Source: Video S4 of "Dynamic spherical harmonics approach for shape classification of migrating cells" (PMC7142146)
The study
The authors develop a way to describe the 3D shape of migrating cells, and its change over time, and apply it to simulated cells and to T cells imaged in mouse lymph node, submandibular salivary gland and skin.

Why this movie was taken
It is an example of the experimental data. T cells from GFP+ or dsRed+ donor mice were transferred to recipients, which were then infected with a virus to generate memory T cells. CD8+ T cells were filmed by intravital two-photon microscopy and deconvolved; they appear red here. Single 3D view at 45 degrees perspective, animated in Imaris at 15 fps. The volume signal is shown alone, then changes to opaque computed surfaces by about halfway; the surfaces later become partly transparent, and the video resets to the volume view. These display changes are not biological. Skin frames were 60 s apart. Scale bar 10 µm; tiny clock at lower right.

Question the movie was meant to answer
What shapes do T cells have in this tissue, and how do their shapes and positions change over time?

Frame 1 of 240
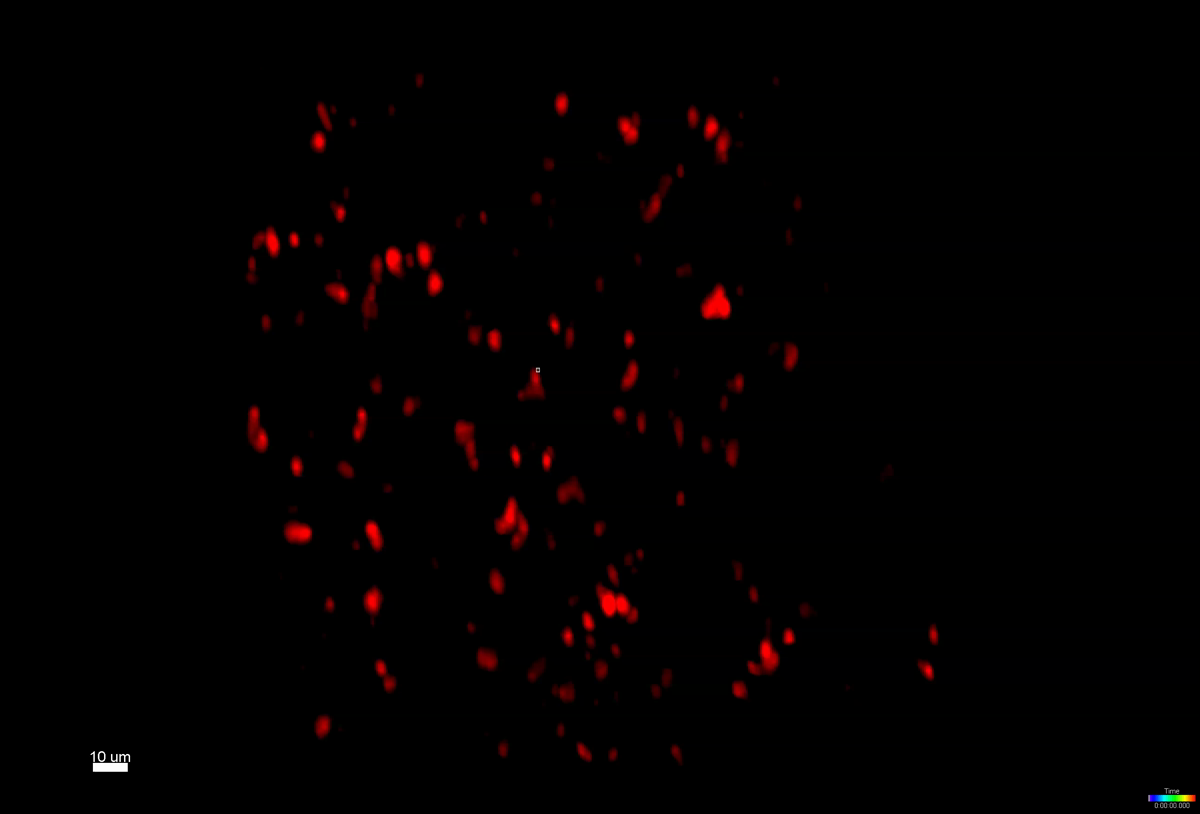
The system is a population of CD8+ T cells, probably memory cells generated by the virus, most likely in a lymph node rather than skin: the volume is crowded with compact cells, whereas the study's skin and salivary gland movies show a few long, branched cells. The transferred cells carry the fluorescent protein, which fills the cell body, so the host cells and matrix they crawl through are present but dark. T cells in other studies move in an amoeboid way: actin polymerization pushes the front forward while myosin contraction pulls in the rear, often leaving a trailing uropod. Shape therefore records how force and confinement act on each cell. In lymph nodes T cells typically crawl at 12–15 µm/min along a scaffold of fibroblastic reticular cells (PMC6743022), whereas epidermal memory cells are elongated and branched and move at only 1–2 µm/min (PMC7917134). The movie asks which shapes these cells take and how shape and position change together.

At the start, the cells are scattered unevenly through the volume. Most are compact ovals only several micrometres long, suggesting few broad extensions at this instant. A minority are elongated, bent or lobed, as expected of polarized or squeezing cells. Several touch or overlap, so the larger triangular bodies may be neighbouring cells rather than single branched ones. Dim, tiny spots may be deeper cells, weakly labelled parts or fragments. One frame cannot show which cells are moving.

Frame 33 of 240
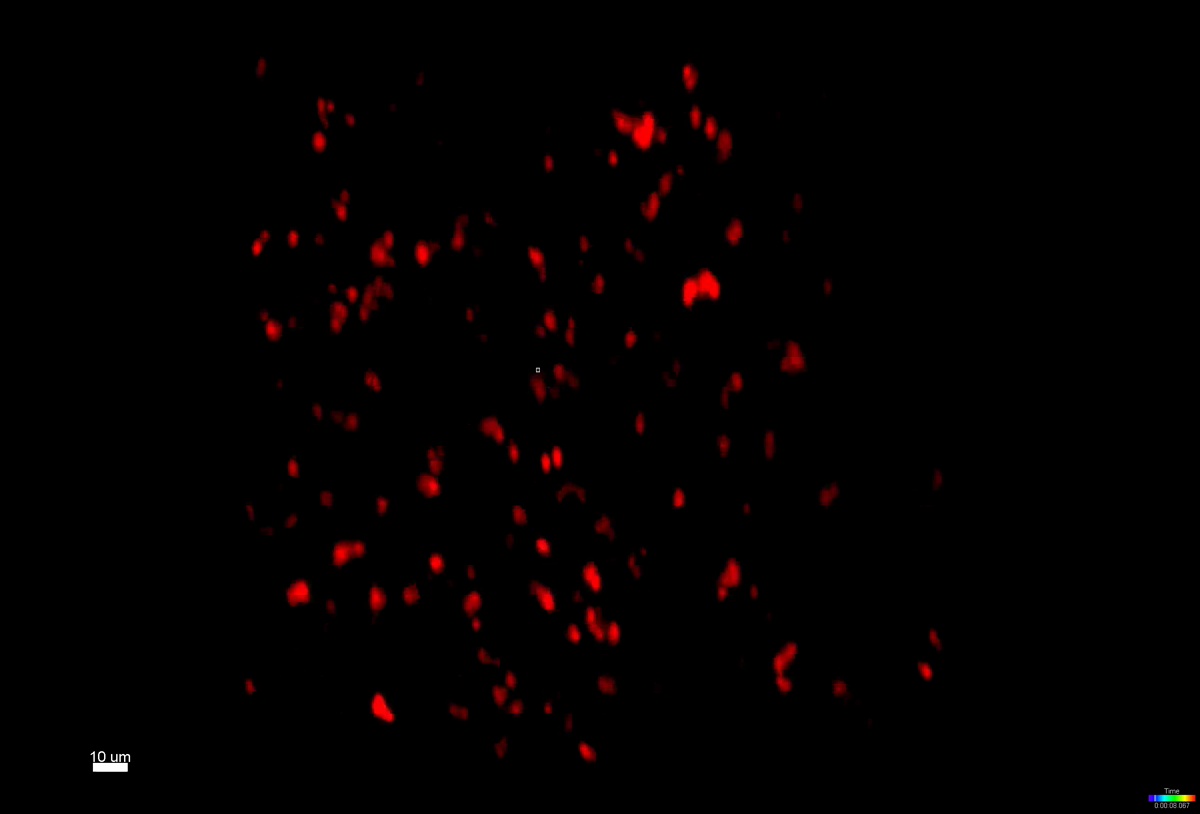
The T cells behave as a mixed population: many migrate and remodel their outlines while others hold their place, consistent with separate states of crawling and arrest. The two cells lying apart from the rest at the edge of the field barely move, a short row of bodies at the upper right keeps its arrangement, and near the centre a compact cell stays put as another settles beside it. Elsewhere, one oval cell travels more than a body length toward a neighbour, and together they form a larger bright body. A crowded group deeper in the field has rearranged. A dim central cell narrows into an arch, probably bending around an unlabelled obstacle or linking two protrusions.

The large triangular body splits into two and then rejoins, supporting the earlier suspicion of adjacent cells. Brief contact, or passing at different depths, explains this better than division, which is slower and would not reverse. The clock reads about 8 seconds after eight stepwise changes in cell position, so it probably counts recorded volumes rather than real seconds, and I infer no speeds yet.

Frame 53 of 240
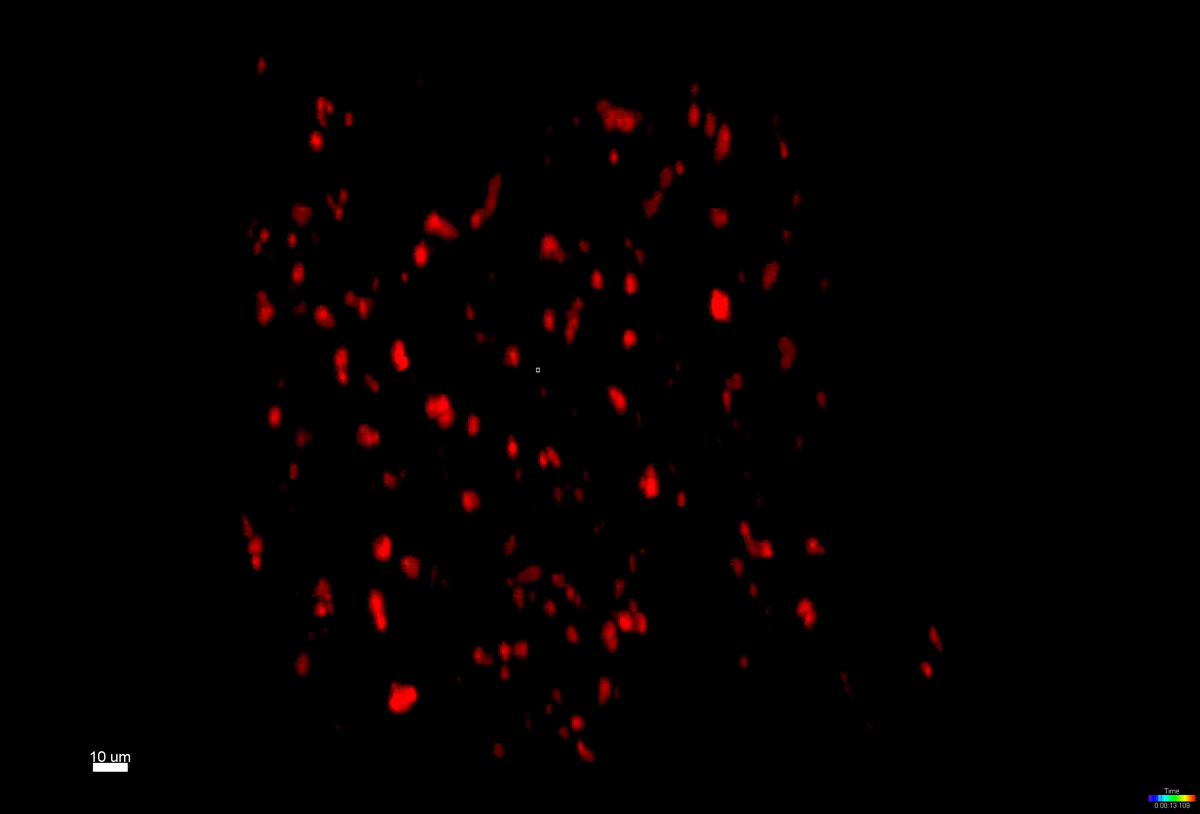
The T cells keep crawling and repolarizing, but motile and anchored cells lie side by side, so each cell's own state or contacts probably govern its motility more than a shared signal. The central trio, the upper-left cluster and the pair at the edge hold position while cells nearby change places.

The brightest two-lobed body to the right of centre rounds up, stretches along a new axis, then shortens again, ending less than a body length away. If it is one cell, this fits cycles of actin-driven extension and myosin-driven retraction with little net travel; two touching cells changing alignment would look similar. The bright lower-left body also repeatedly forms and loses lobes as it advances. In the upper left, a dim cell draws out into a bent rod well over 10 µm long, probably squeezing through a narrow gap. Below and to the right of centre, one cell stays put while another appears beside it and moves off; overlap explains this more simply than division. The dim arch fades to two spots that stay on its site, so it is probably one sessile body whose thin middle drops out of view rather than a chance alignment.

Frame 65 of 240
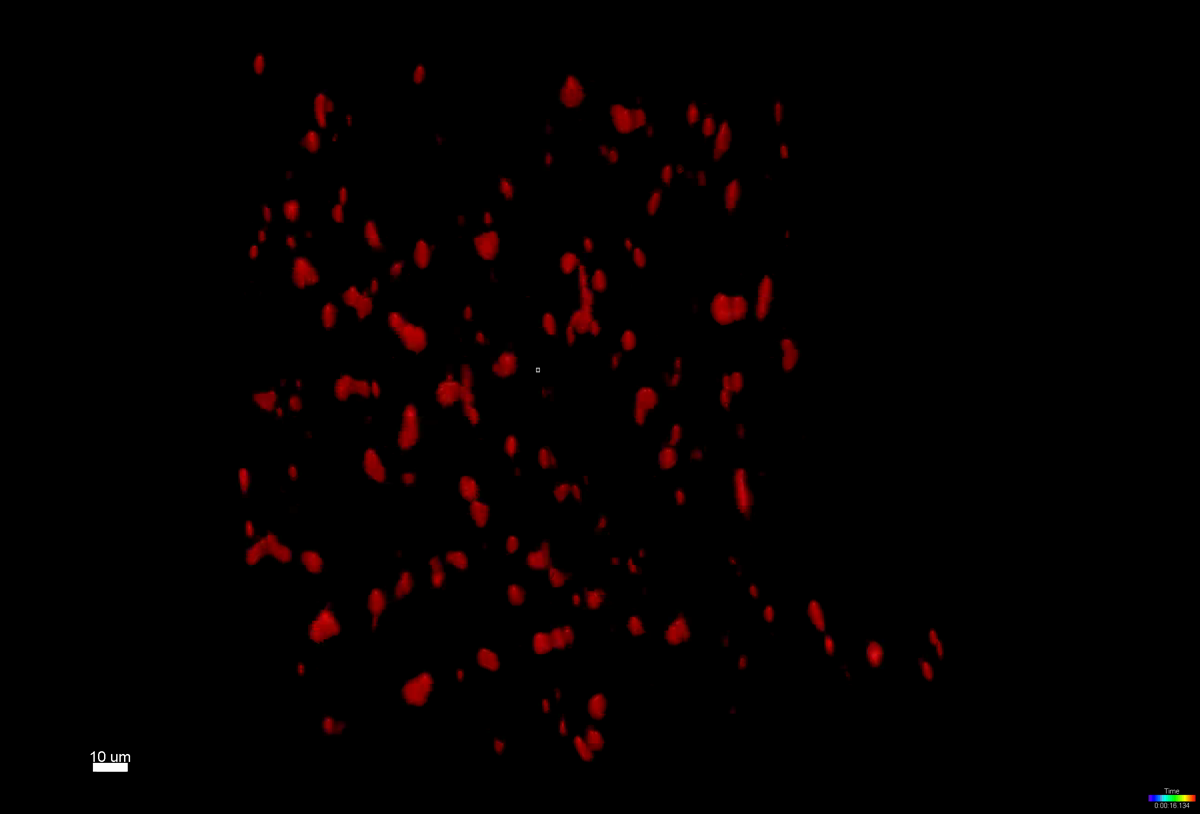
The T cells keep combining steady crawling with shape change in place. The clearest migrant is on the right, where a bent cell straightens into a rod roughly 13 µm long and advances about as far along its own axis, as expected when actin pushes the front and myosin draws in the rear. The brightest cell instead lengthens, rounds and becomes two-lobed without leaving its site, and the edge pair stays anchored.

Above the centre, a compact cell gains a thin process well over 10 µm long, probably an exploratory protrusion or trailing tail, though an overlapping cell is possible. A rounded cell appears inward of the edge pair; its origin is unclear.

The dim arch returns, linking the two spots that stayed put, which favours one cell bridging two footholds. Cells change position in three discrete steps here, once per clock second, so the clock counts recorded volumes. Comparable lymph-node imaging records one every 20 s (PMC6743022); on that assumption this interval is about one minute and the migrant moves near 13 µm/min. The smoothing and dimming affect every body at once, so they are a display change rather than a change in the cells.

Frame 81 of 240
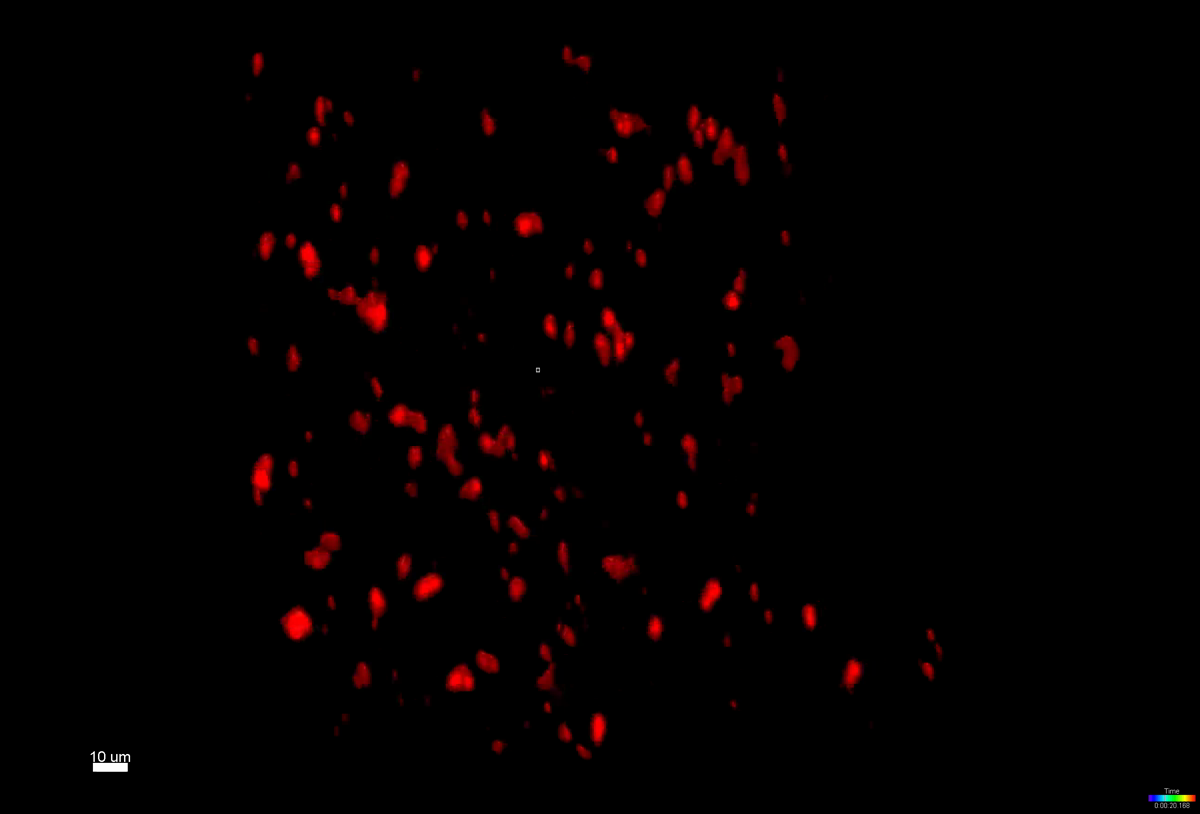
The motile T cells run through a stretch-and-shorten crawling cycle, so their changing shape now accompanies net travel. The cell inward of the edge pair draws out along its path, then compacts about 8 µm farther from that pair. The bright lower-left body passes from two lobes to an oval to a rounded cell while shifting a similar distance, and the cell below it stretches, then shortens about 12 µm away. Extension by actin, followed by myosin-driven retraction of the rear, would explain this. These cells make roughly 2–3 µm per recorded step, or 6–9 µm/min if steps are 20 s apart: slow for a resting lymph node but within the range of reactive ones (PMC6743022).

The edge pair and the brightest central-right cell stay anchored. The uppermost cell thins and bends at the volume boundary, probably leaving it. The long process above the centre thickens to a rod and then resolves into two adjacent compact bodies, so overlapping cells explain it better than a single thin protrusion.

The earlier smoothing and dimming reversed, so that was not a lasting switch to surfaces.

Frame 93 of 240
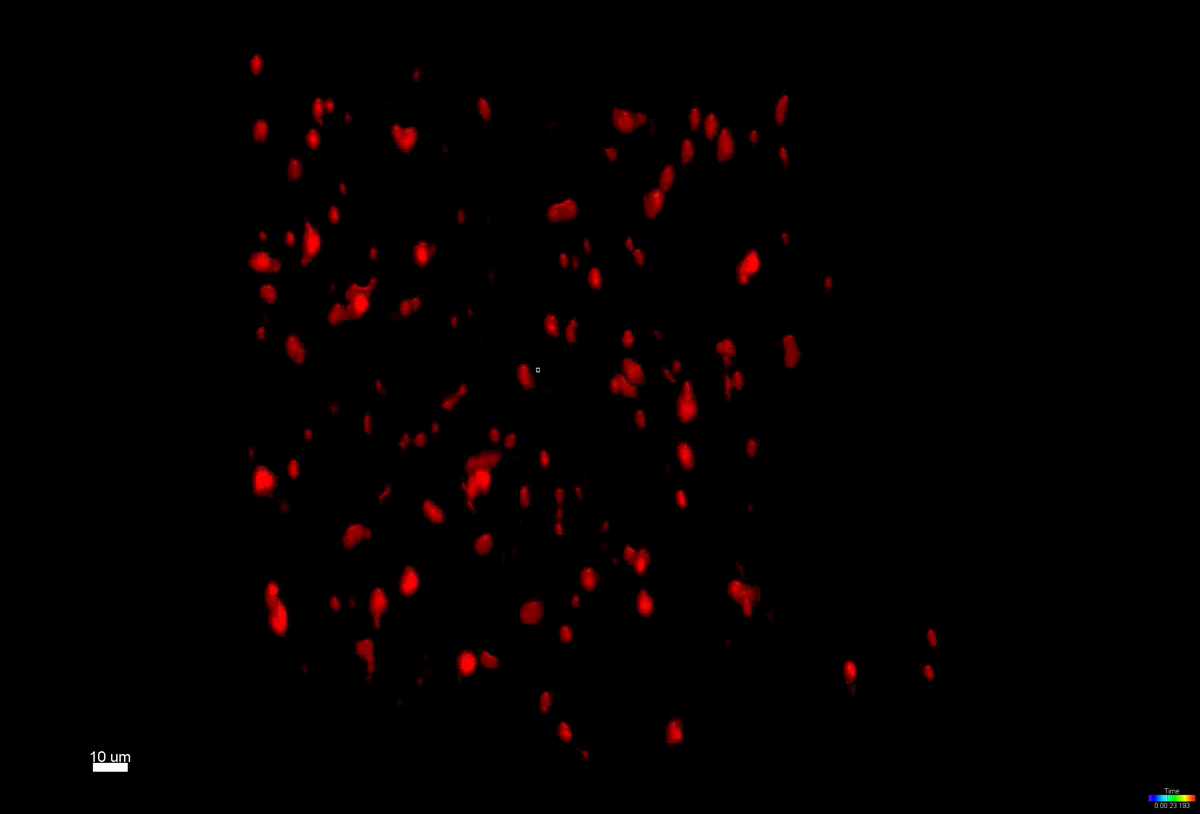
Individual T cells appear to switch between crawling and pausing, so the two states look less fixed than the earlier anchored-versus-motile split suggested. The cell inward of the edge pair now holds position with a slender process below it, perhaps a uropod or exploratory protrusion. Conversely, the bright cell right of centre, which had held its site, probably stretches out and leaves, ending about 12 µm away while a dim bent remnant or neighbour fades behind it. A cell below and right of centre that had been crawling dims, becomes bent and branched, and shifts about 9 µm.

Two migrants advance steadily. One in the upper left shortens from a rod to a round, then notched cell over about 12 µm; another, above centre, rounds up and stretches again over about 10 µm. That is 3–4 µm per recorded step, or 10–12 µm/min at an assumed 20 s, and fits actin-driven extension alternating with myosin-driven retraction.

Left of centre, a bright body tapers into a spindle, then only a thin, dim rod remains, probably because the cell squeezes forward or out of the volume. The uppermost cell fades away, supporting its suspected exit. The edge pair remains anchored.

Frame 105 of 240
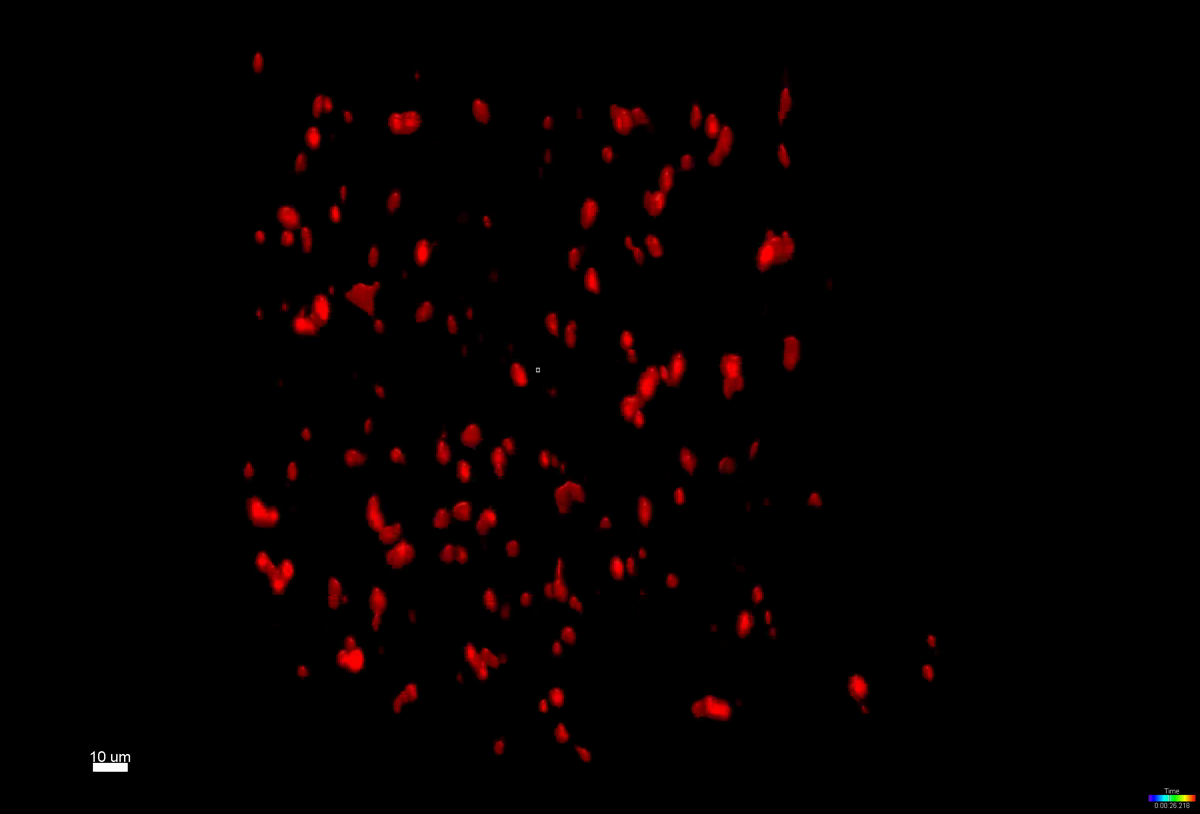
The T cells both disperse and regroup, mostly by stretching, turning and rounding up. The bright crowd below and left of centre breaks into separate compact cells, so it was a short-lived gathering rather than one large cell.

In the upper left, a bright cell moves about 12 µm away and uncovers a dim triangular cell that holds its place and outline. This cell is probably spread and branched in itself, weakening my general suspicion that triangular bodies are neighbouring cells.

Along the left side, a bright cell is drawn into a spindle, then shortens about 9 µm farther on. The two-lobed cell below it rounds up before forming three lobes. At the site of the dim arch below the centre, a string of dim spots fills out into a bent, brighter body, either the sessile cell thickening or a second cell squeezing in over it.

The cell inward of the edge pair lengthens its process, then shifts about 5 µm toward it, favouring an exploratory leading protrusion over a uropod. The edge pair stays anchored.

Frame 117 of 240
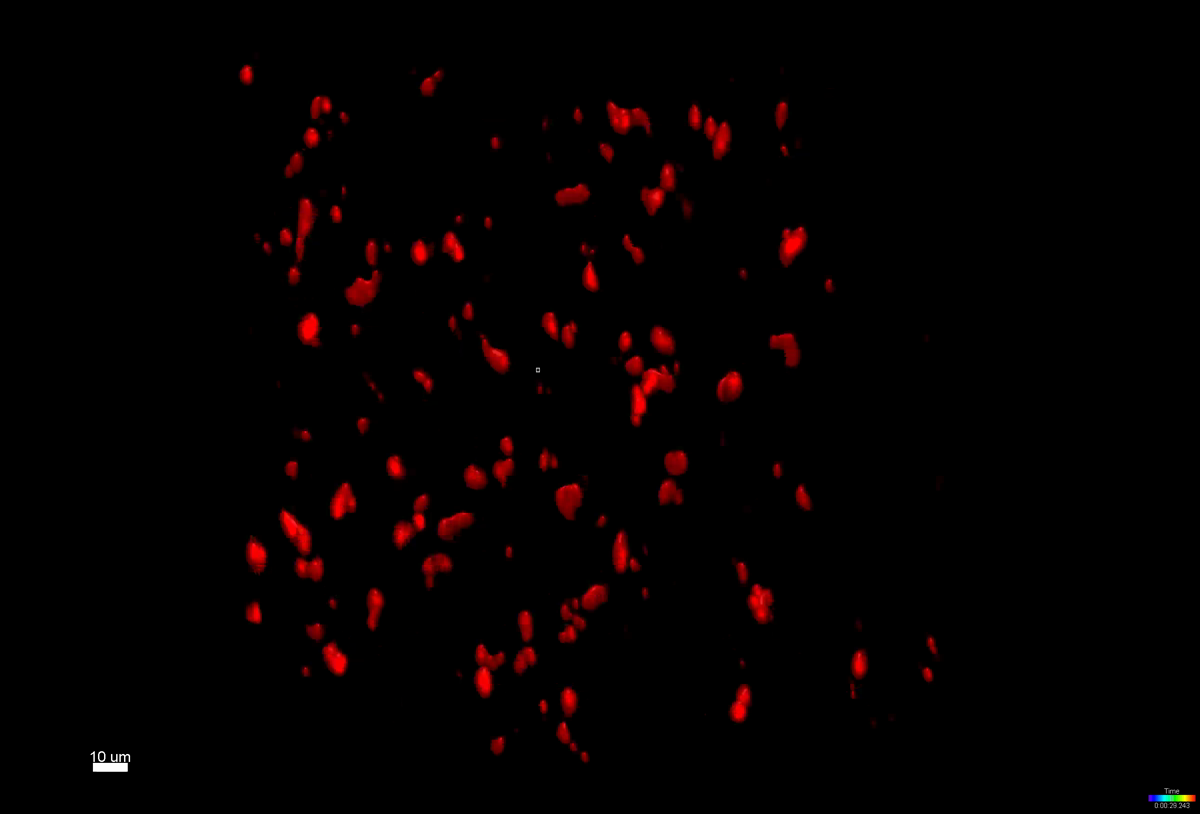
The migrating T cells repeatedly round up between steps and often set off on a new axis. Near the upper boundary, a two-lobed cell compacts, then travels about 13 µm and ends with a thin process ahead of it, over 4 µm per recorded step, or about 13 µm/min at an assumed 20 s. Along the lower edge, a bright cell shortens, turns roughly a right angle and lengthens again about 8 µm away. Beside the centre, another extends a slender process in its direction of travel. Actin-driven extension at a newly chosen front would explain these turns, probably as cells probe for passable gaps.

The dim triangular cell stays put but loses its corners and becomes bean-shaped, so sessile cells also remodel. At the arch below the centre the gap fills into a broad, brighter, rounded body, either the sessile cell spreading or a second cell lying over it. The cell inward of the edge pair now shifts about 7 µm away from the thin material below it, which makes my leading-protrusion reading uncertain and a trailing remnant plausible. The edge pair remains anchored.

